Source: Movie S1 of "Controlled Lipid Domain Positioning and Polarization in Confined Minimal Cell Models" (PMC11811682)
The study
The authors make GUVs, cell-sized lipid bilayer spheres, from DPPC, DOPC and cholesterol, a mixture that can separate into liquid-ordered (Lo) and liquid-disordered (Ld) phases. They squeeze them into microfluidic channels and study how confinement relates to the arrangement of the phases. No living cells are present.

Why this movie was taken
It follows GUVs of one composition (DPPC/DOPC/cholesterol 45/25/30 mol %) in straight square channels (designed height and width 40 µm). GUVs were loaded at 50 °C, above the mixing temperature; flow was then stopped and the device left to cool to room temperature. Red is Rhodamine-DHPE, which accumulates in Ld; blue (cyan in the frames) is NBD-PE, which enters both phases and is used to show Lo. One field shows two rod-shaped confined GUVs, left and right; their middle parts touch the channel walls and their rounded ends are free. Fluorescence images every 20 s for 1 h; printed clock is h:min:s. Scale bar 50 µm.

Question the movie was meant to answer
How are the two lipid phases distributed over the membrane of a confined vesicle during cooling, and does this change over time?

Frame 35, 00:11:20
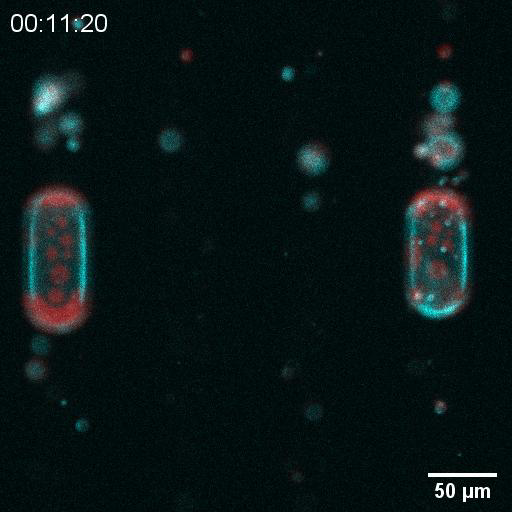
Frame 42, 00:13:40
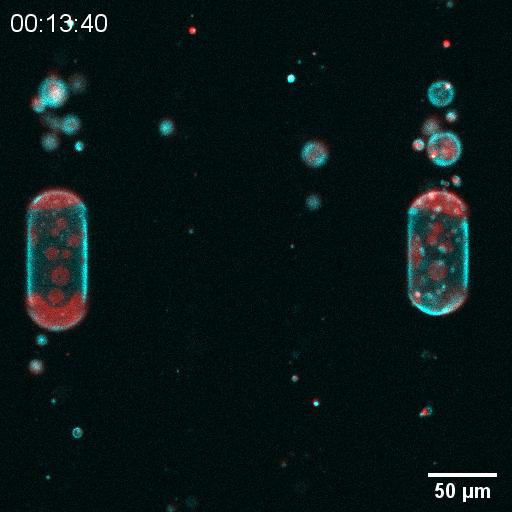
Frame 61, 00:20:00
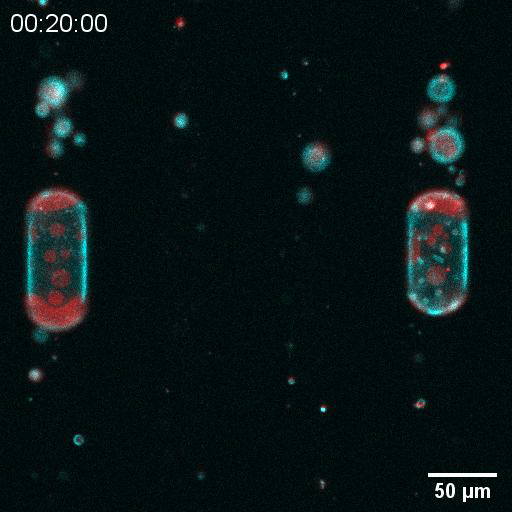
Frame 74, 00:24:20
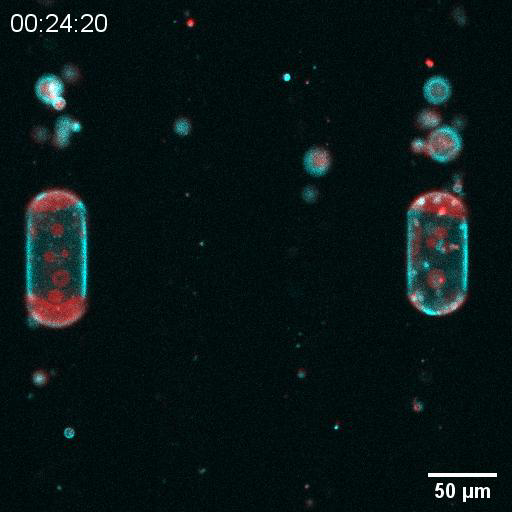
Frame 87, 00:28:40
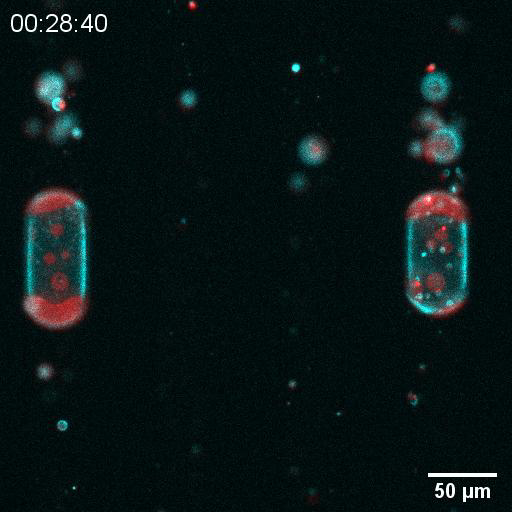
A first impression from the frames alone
A domain sits in a matching notch of the cap for many minutes before fusing, and the cap edge later stays dipped opposite the next domain. Frames: the lowest Ld domain lies in a concave part of the cap edge from about 10:00-13:40 to 26:20 and is fully merged by 27:00. The edge then dips again by 28:40 and remains concave toward the remaining domain. Known: once two fluid domains touch, line tension fuses them quickly, as elsewhere in this movie. Inference: the edge deforms to avoid the domain, which suggests a repulsion strong enough to bend a phase boundary, for example from dimpled membrane or trapped water film. Alternatively Ld simply climbs further along the corners than on the flat face, so the notch is geometric and the domain sits there by chance.

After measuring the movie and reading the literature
A curved cap edge holds a slow-moving domain
In a vesicle squeezed in a channel, one round lipid patch sat in a hollow of the end cap's edge for about twenty minutes before merging, but the hollow came back with no patch in it, and another vesicle shows such a hollow with no patch near it, so the patch is probably not pushing the edge away.

Limits first. This is one event in one vesicle. Membrane height, the far face and tension were not imaged or varied, so the cause of the notch is untested. Cap geometry alone does not predict which caps are notched: about 1 of 8 clear Ld caps on Lo-rich rods in Figure S4 has a deep notch and a very large one there is flat; this vesicle's own top cap is concave in 0 of 100 frames.

What is seen is real. A round Ld domain on the wall-facing membrane lies in a concave part of the lower cap's edge and merges between frames 80 and 81; the edge is nearly flat at 27:00 and concave again by 28:40. The close-up movie S2 shows the arrangement already at about 6 min, when Ld forms a U along the sides and end, so the domain waited about 20 min. The gap is mostly 1.1-1.9 µm at 14-20 min and unresolvable from about 24 min.

The inference that the edge bends to avoid the domain is not supported. After fusion the dip returns in about 100 s (sagitta 1.7 to 6.2 µm) with the same central radius, 9-11 µm, while the nearest domain is 10 µm away. The dip sits on the cap midline although that domain is about 4 µm to the right. The domain moves toward the edge as the edge retreats, and later comes nearer while the dip becomes shallower. In Figure S4 a different Lo-rich vesicle has a deep notch with no clear domain in or beside it. So 2 of 2 notches that could be checked exist without a close domain. One measurement leans the other way: the dip was deeper with the domain present (7.5-8.8 µm) than after it.

Inferred, not shown: Ld extends further along the channel corners than over the flat contact patch, leaving a hollow in the wall-facing edge. The long wait is also probably ordinary, because 3 wall domains here have an apparent diffusion coefficient near 0.001 µm2/s, so a micrometre gap can last 20 min; substrate drag is established, but there is no free-membrane control in this movie. A short-range delay during the last 2-3 min is not excluded.

The paper shows this edge in Figure 2C, says Ld gathers at corners first and that body domains can be kinetically trapped, and does not analyse the notch. What is left as new is small: the dip's return without a domain, and the residence time.

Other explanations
1. Repulsion (dimpling or trapped water) bends the cap edge: about 5%. For: gap of 1-2 µm kept for many minutes with facing curved edges; the pre-fusion dip is deeper (7.5-8.8 µm) than the returned one (6.2 µm falling to 3.2). Against: notch without a domain (2 of 2 checkable), midline position, approach of the next domain during the dip. The notch radius (10-11 µm) is also larger than domain radius plus gap (about 7.5 µm).
2. Notch independent of the domain, but a short-range barrier delays the final fusion: about 20%, compatible with the main claim. For: gap unresolved for about 2-3 min with distinct outlines. Against: fitted blur sigma is about 1-2 µm and the domain is very slow; slow approach or film drainage would look the same. Not testable here.
3. The notch is a leftover of the early U-shape that relaxes slowly: about 15%. For: it follows the U-shape and flattens over the hour. Against: it re-forms from a nearly flat edge within 100 s, which a passive leftover should not do.
4. Near and far faces superposed give a false notch: below 3%. For: widefield imaging and haze in the notch. Against: sharp edge, discrete fusion, cap area rising from about 690 to 757 µm2.

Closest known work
Nearest opened: PMC11811682 (source): same vesicle and images; states corner accumulation and kinetic trapping. Left as new: only the measurement that the edge dip returns without a domain, and the residence time.
PMC6023006 (opened, selected passages): review of membrane diffusion, citing Cicuta et al. 2007 for domains in free GUVs (1/R scaling) and stronger size-dependent drag near a substrate. Same physics for slow wall domains; no cap notch.
PMC10608175 (opened, selected passages): elastic theory of a domain fusion barrier at nanometre distances; the gaps here are micrometres.
PMC7474073 (search result only, not opened): geometry pins phases on scaffolded vesicles.
From memory, not read: repulsion between dimpled domains and trapped coarsening (Ursell, Semrau, Yanagisawa); searches did not return them.

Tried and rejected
Cap size as the cause of concavity: rejected as a general rule, because Figure S4 has a very large cap with a flat edge. Gap fitting from frame 61 mostly failed, so contact time is only 'unresolved from about frame 73'. Automatic notch position at frames 73-80 jumps to the sides of the touching domain and was not used. The dark Lo hole as a free-membrane mobility control gave mixed detections and no number, so 'slow' has no in-movie comparison. The right vesicle's upper-cap fit is noisy (sagitta -2.9 to 5.8 µm); it turns concave as a side Ld strip joins it with domains below, so it is not a clean control. Far-face edge shape could not be recovered from haze.

